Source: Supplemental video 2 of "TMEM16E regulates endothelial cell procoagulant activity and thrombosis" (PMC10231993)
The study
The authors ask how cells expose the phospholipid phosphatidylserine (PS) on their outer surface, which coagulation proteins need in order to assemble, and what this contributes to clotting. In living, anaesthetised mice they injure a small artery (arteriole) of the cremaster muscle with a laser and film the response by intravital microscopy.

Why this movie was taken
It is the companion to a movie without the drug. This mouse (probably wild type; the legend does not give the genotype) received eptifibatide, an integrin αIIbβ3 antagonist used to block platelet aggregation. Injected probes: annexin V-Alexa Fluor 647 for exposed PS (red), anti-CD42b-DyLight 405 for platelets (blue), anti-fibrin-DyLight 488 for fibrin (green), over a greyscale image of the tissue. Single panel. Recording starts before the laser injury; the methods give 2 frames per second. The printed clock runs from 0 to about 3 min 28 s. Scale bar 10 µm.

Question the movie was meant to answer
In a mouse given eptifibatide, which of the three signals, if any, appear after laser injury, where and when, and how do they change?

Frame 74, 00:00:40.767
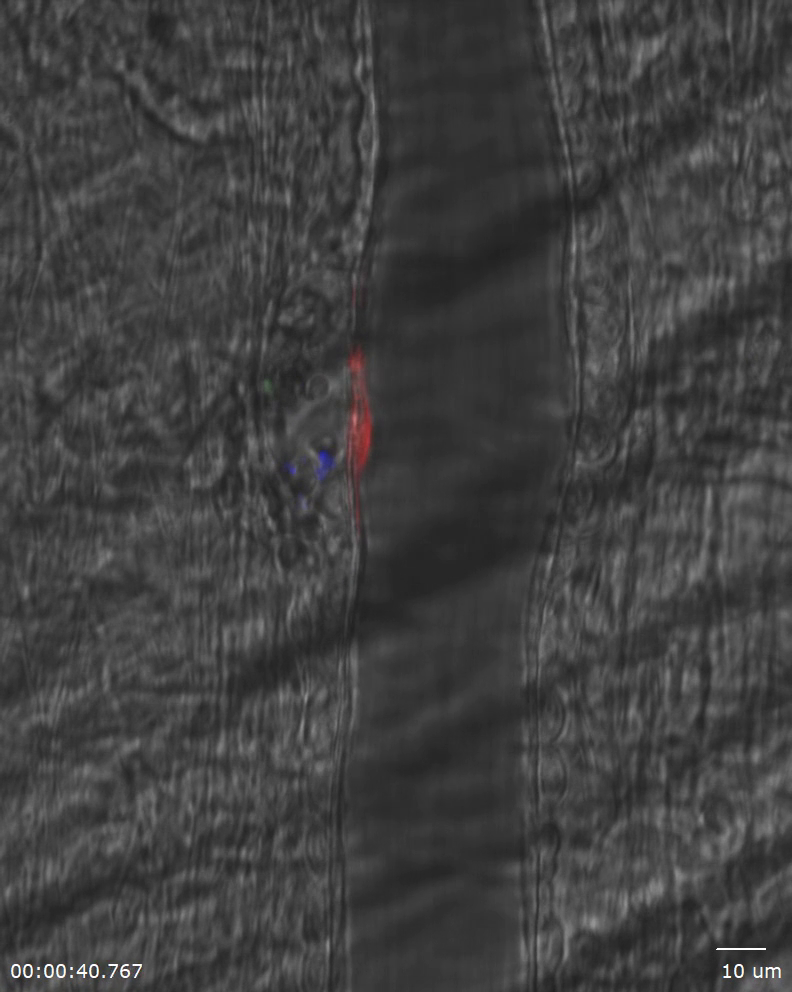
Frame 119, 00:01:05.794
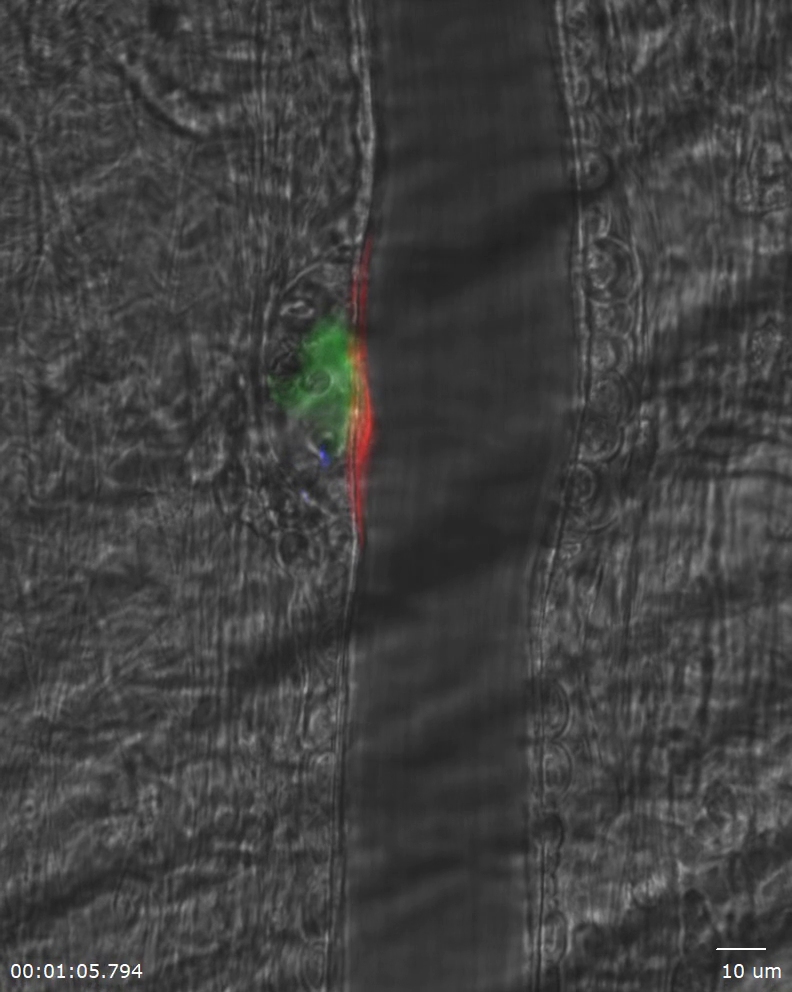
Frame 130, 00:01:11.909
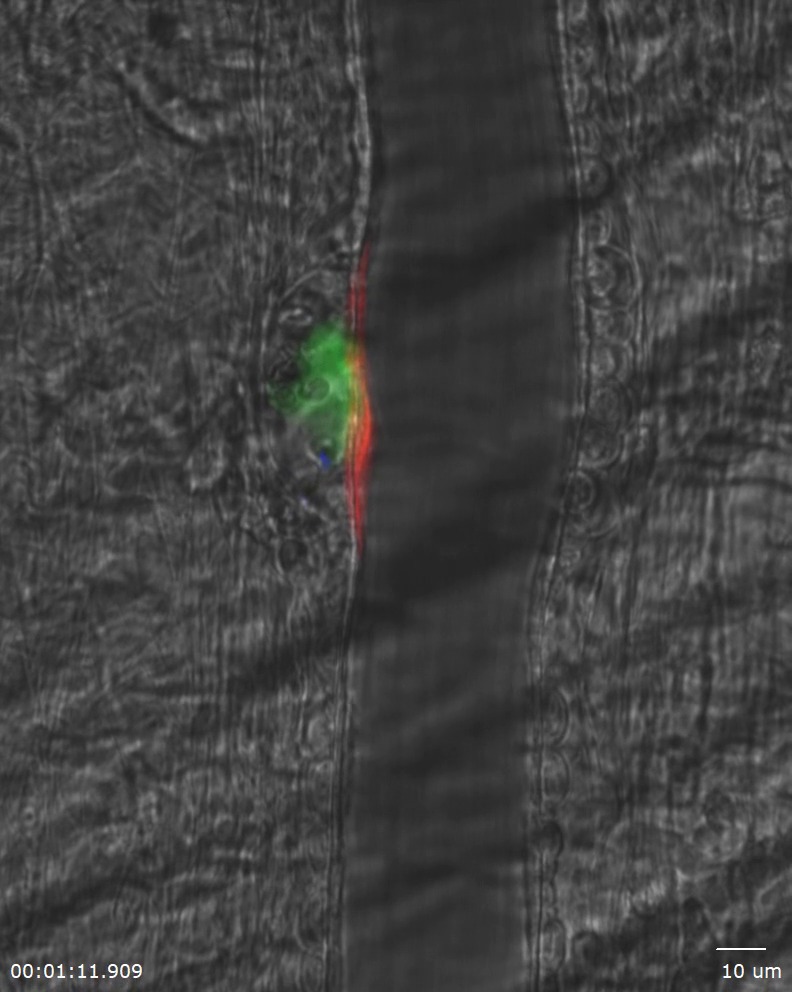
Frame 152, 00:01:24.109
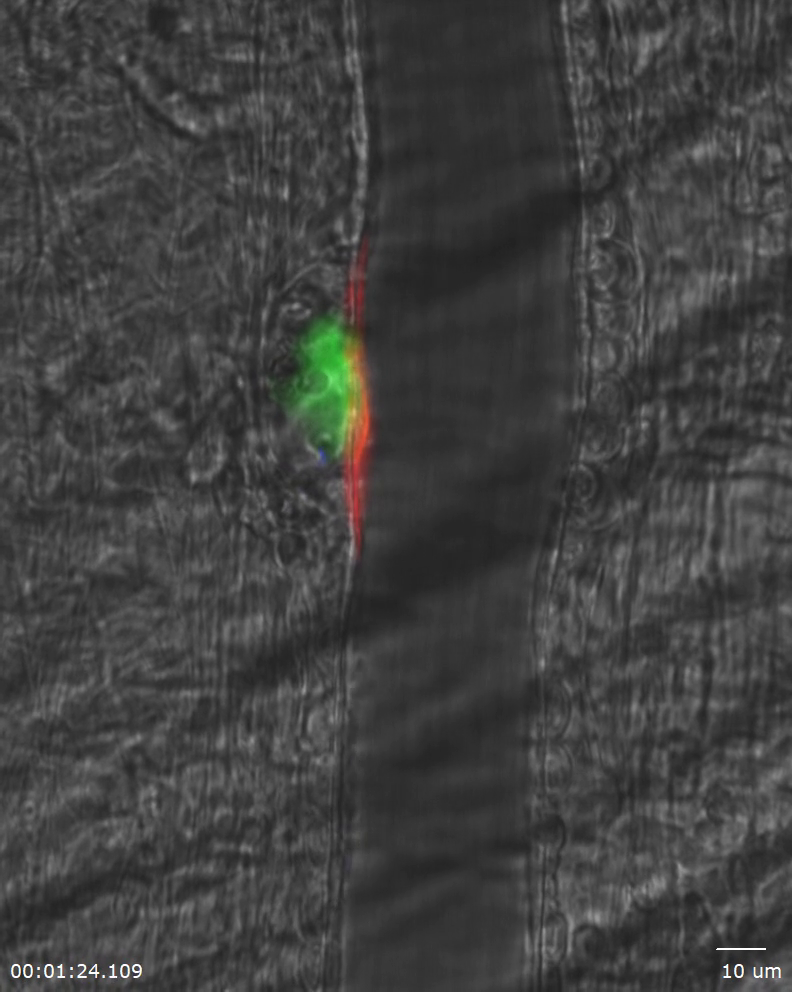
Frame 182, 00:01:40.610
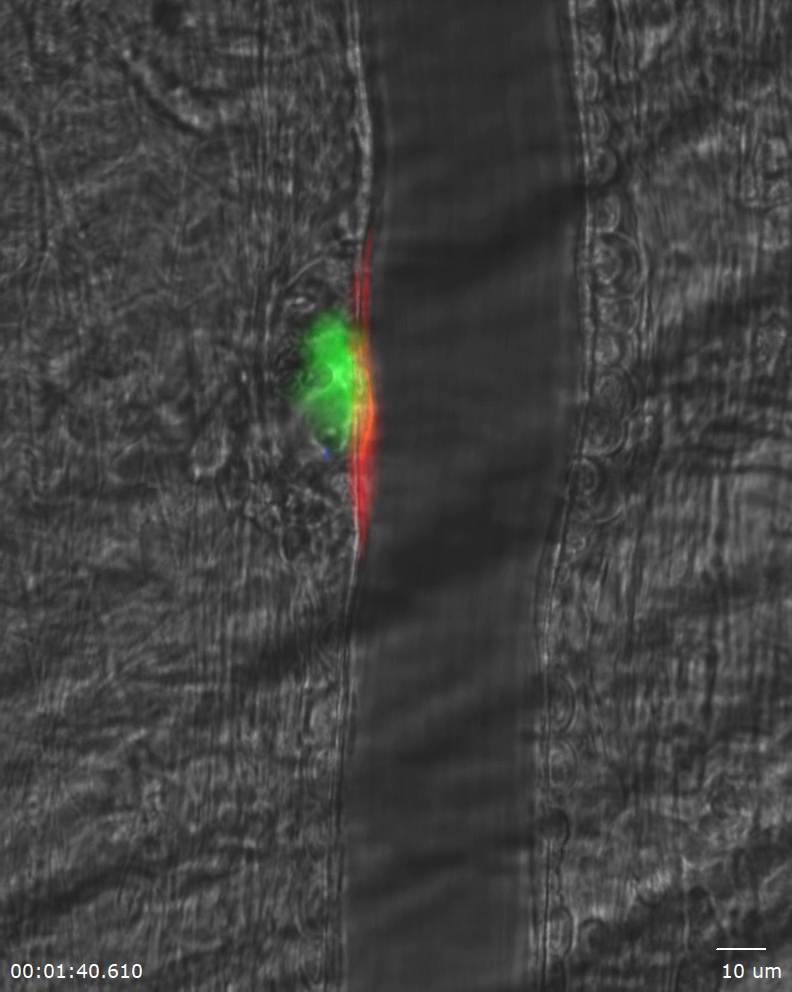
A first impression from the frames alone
The exposed PS forms a long CD42b-negative strip shaped like lining cells, not like a platelet deposit. Seen: annexin V appears at about 17-18 s on the luminal edge, joins into a spindle about 35 µm long and later a strip of about 75 µm, and never takes the shape of the CD42b deposits, which shrink as it brightens. Known: activated or damaged endothelium and activated platelets can both expose PS. Inference: injured endothelial cells are the main visible PS source when aggregation is blocked. Platelet fragments, or platelets that shed CD42b, remain possible because no endothelial marker was used.

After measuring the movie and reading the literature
Clotting lipid lines the vessel, not platelets
In one mouse given an anti-clumping drug, the clot-promoting lipid PS forms a 74 µm strip on the wounded vessel's wall where almost no platelets are visible, which is what the source paper itself reports; that the strip is lining cells was not tested with a marker.

What decides whether the red strip is made by lining cells is a marker for those cells, or removal of platelets. Neither is available in these movies, so cell identity is inferred.

What is seen, in one injury: after a laser wound in a mouse given eptifibatide, annexin V appears on the luminal edge about 11 s after the hit and grows to a 74 µm strip. CD42b fades to nothing meanwhile. Across the whole movie, 6 of 204 frames holding both colours share any pixel, at most 2.1% of the red area.

Some measurements cut the other way. For a few seconds a faint CD42b line coated the downstream wall, and 170 of its 186 rows later turned red; early CD42b is weakly related to final brightness (rho 0.27). But 200 of 370 red rows, including the upstream arm, had none, and early CD42b does not predict onset (rho 0.09). The strip reaches 5 µm in thickness, more than a flat cell, so shape proves little.

The companion movie without the drug repeats the wall strip (1 of 1). Its large platelet core is almost dark in red, median 2.7 grey levels over 319 frames against about 57 elsewhere. The separation is less clean there: 313 of 344 frames have some overlap, median 17% of red, and red also lies within the fibrin-filled wound. Wall rather than platelets is about 88% likely; endothelium specifically about 72%.

The source paper already reports this: in its abstract, Figure 3 with three probes, Supplemental Figure 5 in three dimensions, and the movie's own legend. Benzbromarone lowers annexin V under eptifibatide. The knockout evidence is mixed on the page: under eptifibatide, Figure 4J shows a lower median area under the curve without TMEM16E, yet Figure 4I plots a higher time course. The commentary PMC10231982 restates the finding.

One leftover is the order in which the wall lights up. In both movies a patch farther from the centre turns red before the gap inside it. The paper describes extension in both directions but, in what I read, not skipped gaps; a preprint abstract finds PS confined to the wounded cell in vitro. Focus, the platelet mass and smooth creeping at the outer tips speak against reading this as cell-by-cell recruitment, and no borders were labelled. An endothelial border stain in the same preparation would settle both questions.

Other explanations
1. Platelets or fragments that lost CD42b: about 8%. For: 170 of 186 early-blue rows turn red; rho 0.27 with final brightness; eptifibatide does not block GPIb adhesion (established). Against: 200 of 370 red rows had no early CD42b; onset uncorrelated. A share in the downstream arm is not excluded.
2. Subendothelial or smooth-muscle cells, or debris opened by the laser: about 16% as main source. For: up to 5 µm thick; in Movie 1 red lies inside the fibrin-filled wound from frame 27 on; the paper says disruption versus activation is unknown. Against: in the main movie red follows the luminal edge and extends beyond the pocket.
3. Annexin V caught on fibrin or microvesicles: about 2%. In the main movie no red pixel overlaps green at frames 45, 60 and 80; fibrin spans rows 314-461, red 234-603.
4. Artefact (bleed-through, drift, repeated frames): about 2%. No signal in sampled pre-hit frames; no duplicated frames.

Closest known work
PMC10231993 (source, opened): same finding and interpretation, with many injuries and knockouts; nothing is left as new in the main claim.
PMC10231982 (JCI commentary, opened): restates it.
PMC7062866 (review, opened): differs, describes PS-exposing platelets in thrombi.
PMC13738708 (preprint, only the abstract was available): laser-injured endothelium; calcium spreads about 200 µm, PS stays confined to the wounded cell in vitro. Differs from a 74 µm strip in vivo.
PMC3562181 (not opened, abstract): PS-exposing platelets in the thrombus centre.
Left over as possibly new: only the patchy order of onset along the wall.

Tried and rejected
Repeated frames and pre-injury signal as causes. Early CD42b as predictor of red onset: no. Fibrin-trapped annexin in the main movie: extents and timing differ. Shape or thickness as proof of a single lining-cell layer: not supported. My earlier statements of zero overlap (sampled frames only), drift under 4 px and eight searches were wrong; the full counts are 6 of 204 frames, 36 frames over 4 px, and seven searches, which found no earlier open paper with the same in vivo result.

